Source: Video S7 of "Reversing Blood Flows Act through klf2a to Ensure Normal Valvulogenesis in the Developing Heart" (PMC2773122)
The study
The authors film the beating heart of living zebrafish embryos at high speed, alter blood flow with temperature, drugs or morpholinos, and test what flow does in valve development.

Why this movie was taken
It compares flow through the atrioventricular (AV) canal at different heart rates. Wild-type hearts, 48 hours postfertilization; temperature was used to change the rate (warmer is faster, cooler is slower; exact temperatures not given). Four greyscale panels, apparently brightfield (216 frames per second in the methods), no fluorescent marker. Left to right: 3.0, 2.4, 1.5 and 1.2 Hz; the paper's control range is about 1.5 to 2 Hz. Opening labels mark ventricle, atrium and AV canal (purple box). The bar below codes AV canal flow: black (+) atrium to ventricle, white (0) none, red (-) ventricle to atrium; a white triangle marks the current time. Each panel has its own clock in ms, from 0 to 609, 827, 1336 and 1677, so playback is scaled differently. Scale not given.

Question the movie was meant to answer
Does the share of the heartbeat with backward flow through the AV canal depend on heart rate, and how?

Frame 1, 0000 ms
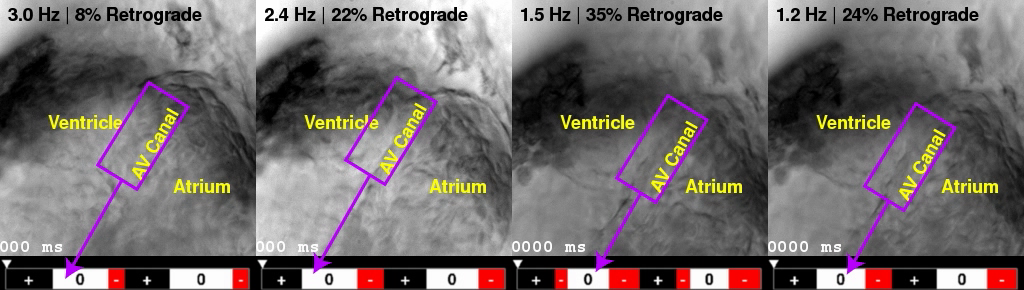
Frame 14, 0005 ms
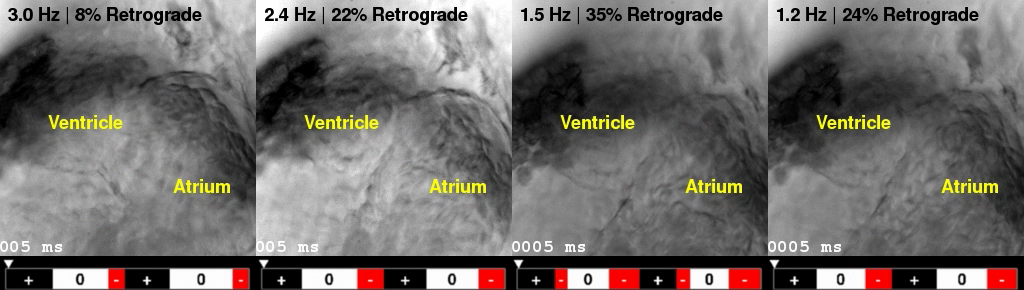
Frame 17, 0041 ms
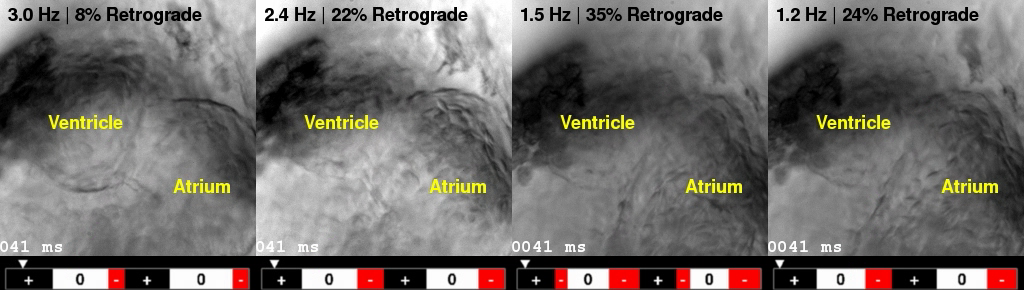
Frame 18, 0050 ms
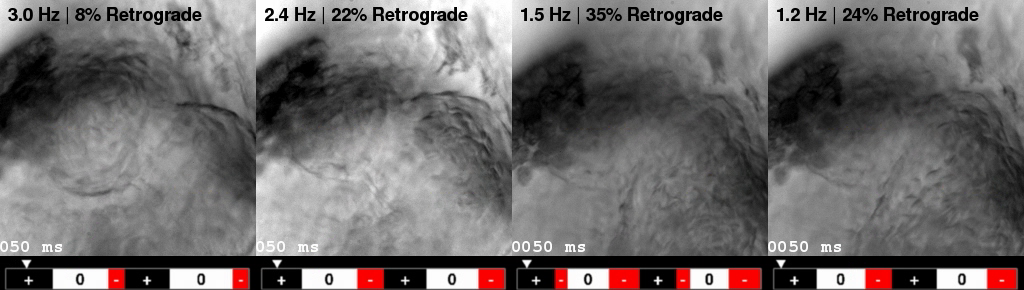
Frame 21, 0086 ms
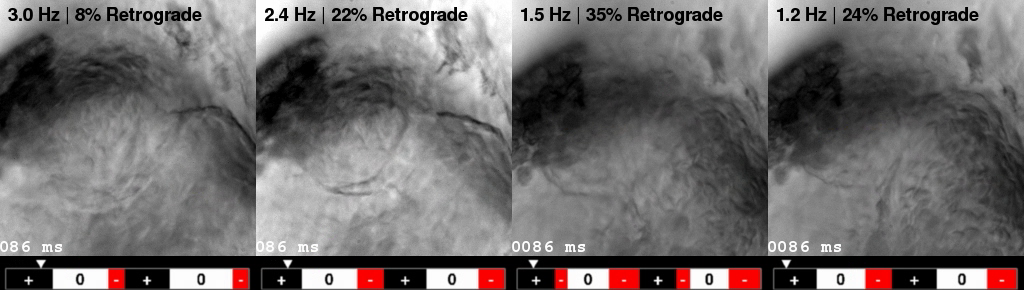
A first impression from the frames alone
Reopening comes at a nearly constant fraction of the beat, so the 1.5 Hz early reversal replaces closed time rather than adding a phase. Using the bar readings in the notes, the interval from end of forward flow to start of late reversal in beat one is about 141, 190, 295 and 340 ms from fastest to slowest, or roughly 47, 46, 44 and 42% of the beat. At 1.5 Hz, the early reversal takes the first 70 ms of this window and leaves a shorter closed phase. Late reversal alone is about 13, 22, 25 and 22%. The peak in total backflow at 1.5 Hz can therefore be read as late closure with normal reopening. This separates a closing fault from a reopening process, and suggests the window is set by something that scales with the whole cycle, perhaps ventricular contraction.

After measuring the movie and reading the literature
Near-constant backflow gap is probably coincidence
In what looks like one zebrafish heart filmed at four rates, the gap between the end of forward flow and the last backflow fills about 40-51% of the beat in all 8 beats, but one tracked piece of ventricular wall suggests the gap starts and ends at different stages of the squeeze at fast and slow rates, so one clock setting it is unlikely though not excluded.

First, the limits. The claim needs several embryos across temperature, blind re-scoring of flow, and canal or whole-chamber tracking. None could be run. What follows is 8 beats from what is probably one embryo, because the panels share pigment and background.

The movie asks how heart rate changes the share of each beat in which blood runs backwards through the atrioventricular canal. The first reader proposed that the canal reopens at a fixed fraction of the beat, so that the early backflow at 1.5 Hz is late closure using up closed time.

The bar readings hold. The interval from the end of forward flow to the last reversal is 47, 46, 44 and 42% of beat one and 51, 43, 43 and 40% of beat two, fastest to slowest. It drifts with rate, and other sums of phases are as constant, as expected when the whole beat stretches. From forward onset, reopening varies from 87 to 73%, earliest at 1.5 Hz.

I tracked one lower ventricular wall edge. Late backflow starts 25-32 ms after 90% of the inward travel in 4 of 4 beats at 3.0 and 2.4 Hz, and 60-116 ms before it in 4 of 4 beats at 1.5 and 1.2 Hz. The end of forward flow also moves, from about maximal size to 47-79 ms before it. Against a large shift, lag from half-contraction is 54-101 ms at every rate with no steady trend, so a fixed delay after contraction remains possible. The fast-rate lags are only 2-3 frames.

In 2 of 2 beats at 1.5 Hz the early reversal ends within 10-17 ms of maximal ventricular size, before 10% contraction. It therefore takes pre-contraction no-flow time. A rebound after atrial contraction is my inference and untested; the same pause at 1.2 Hz has no reversal in 2 of 2 beats. White means no cell motion, not a closed canal, so 'closing fault' is neither shown nor excluded.

Other records are mixed. One 48 hpf control at 2.4 Hz has early reversal and a 44-48% window, so early reversal is not confined to 1.5 Hz; other hearts range from 3 to 51% and control figures from 32 to 53%. Fig S4A already plots two reversals at 1.5 Hz and one at 1.2 and 2.4 Hz, with a shorter window at 1.5 Hz, though its time axis disagrees with its rates. The printed 8% disagrees with its own bars, 13-14%.

No paper I found times these events against rate (searches 26-28, 31-33, 38); the nearest opened is PMC8779957, on afterload. Some cited papers went unchecked. The constant fraction is weak; wall-referenced timing is worth testing.

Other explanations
1. Late closure with normal reopening (reader). For: window at 1.5 Hz (44%) lies between 2.4 and 1.2 Hz, and the zero phase is short by about what early reversal takes. Against: early reversal ends at maximal ventricular size in 2 of 2 beats; reopening from forward onset is earliest at 1.5 Hz. About 0.15. AV canal closure itself was not measured, so this is not excluded.
2. Reopening timed by ventricular contraction. For: it follows half-contraction by 54-101 ms in all 8 beats, with no steady trend in rate. Against: it lies on opposite sides of the 90% point at fast and slow rates, and the start of the window slides against maximal size. A fixed delay in ms would also not explain a fixed fraction of the beat. About 0.25.
3. Scoring or display variation. For: label 8% against bars 13-14%; Fig S5B shows cx36.7 as reverse-zero-forward while Video S6 shows forward-zero-reverse; the S4A '1.5 Hz' trace spans only 420 ms and differs from this movie. About 0.3 as a major contributor.
4. Trivial scaling: every phase stretches with the beat, so many sums look constant. For: other sums have equal or lower CV. About 0.6 as the main reason for the constancy; overlaps with the best explanation.

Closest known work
PMC2773122 (source, opened): nearest. Same movie, two-part reversal in controls, total reversal against rate, and S4A time courses at three of the four rates. Left as new: timing of the window and its relation to wall motion.
PMC8779957 (opened, passages): nearest outside the source. Zebrafish AV junction diameter across the cycle at 56 hpf; junction opens earlier (11% against 40% of the cycle) under vasopressin-induced afterload, with about threefold more retrograde flow. Same idea that opening time and backflow vary; no temperature series.
PMC2291041 (opened, passages): warming 22 to 28 C raises ventricular wall velocity in systole (P=0.02) and, borderline, diastole; edge tracking like mine, no canal flow.
PMC6831700 (opened, passages): retrograde fraction after valve ablation, no rate series.
PMC13025464 (review, opened, passages): no rate-timing result seen.
PMC3751826 and PMC11346936 (seen only as search openings): AV flow modelling in zebrafish, PIV in medaka. Scherz 2008, Kalogirou 2014 and Heckel 2015 were seen only as citations and not checked.

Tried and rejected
First edge tracker locked on static background lines and gave no usable timing (discarded). Redone with background subtraction and a guide path read by eye from the kymographs; the two band widths agree almost exactly, but both follow the same guide, so this is not an independent check. Tracking blood cells to re-score direction was judged unreliable and not attempted: kept frames are about 11 ms apart. Image self-similarity recovered all four rates as a positive control for period. The gata2 beats in S4 differ greatly in length (467 against 319 ms), so they are weak evidence. No calls remained for whole-chamber tracking, other columns, or wall tracking in Video S3.

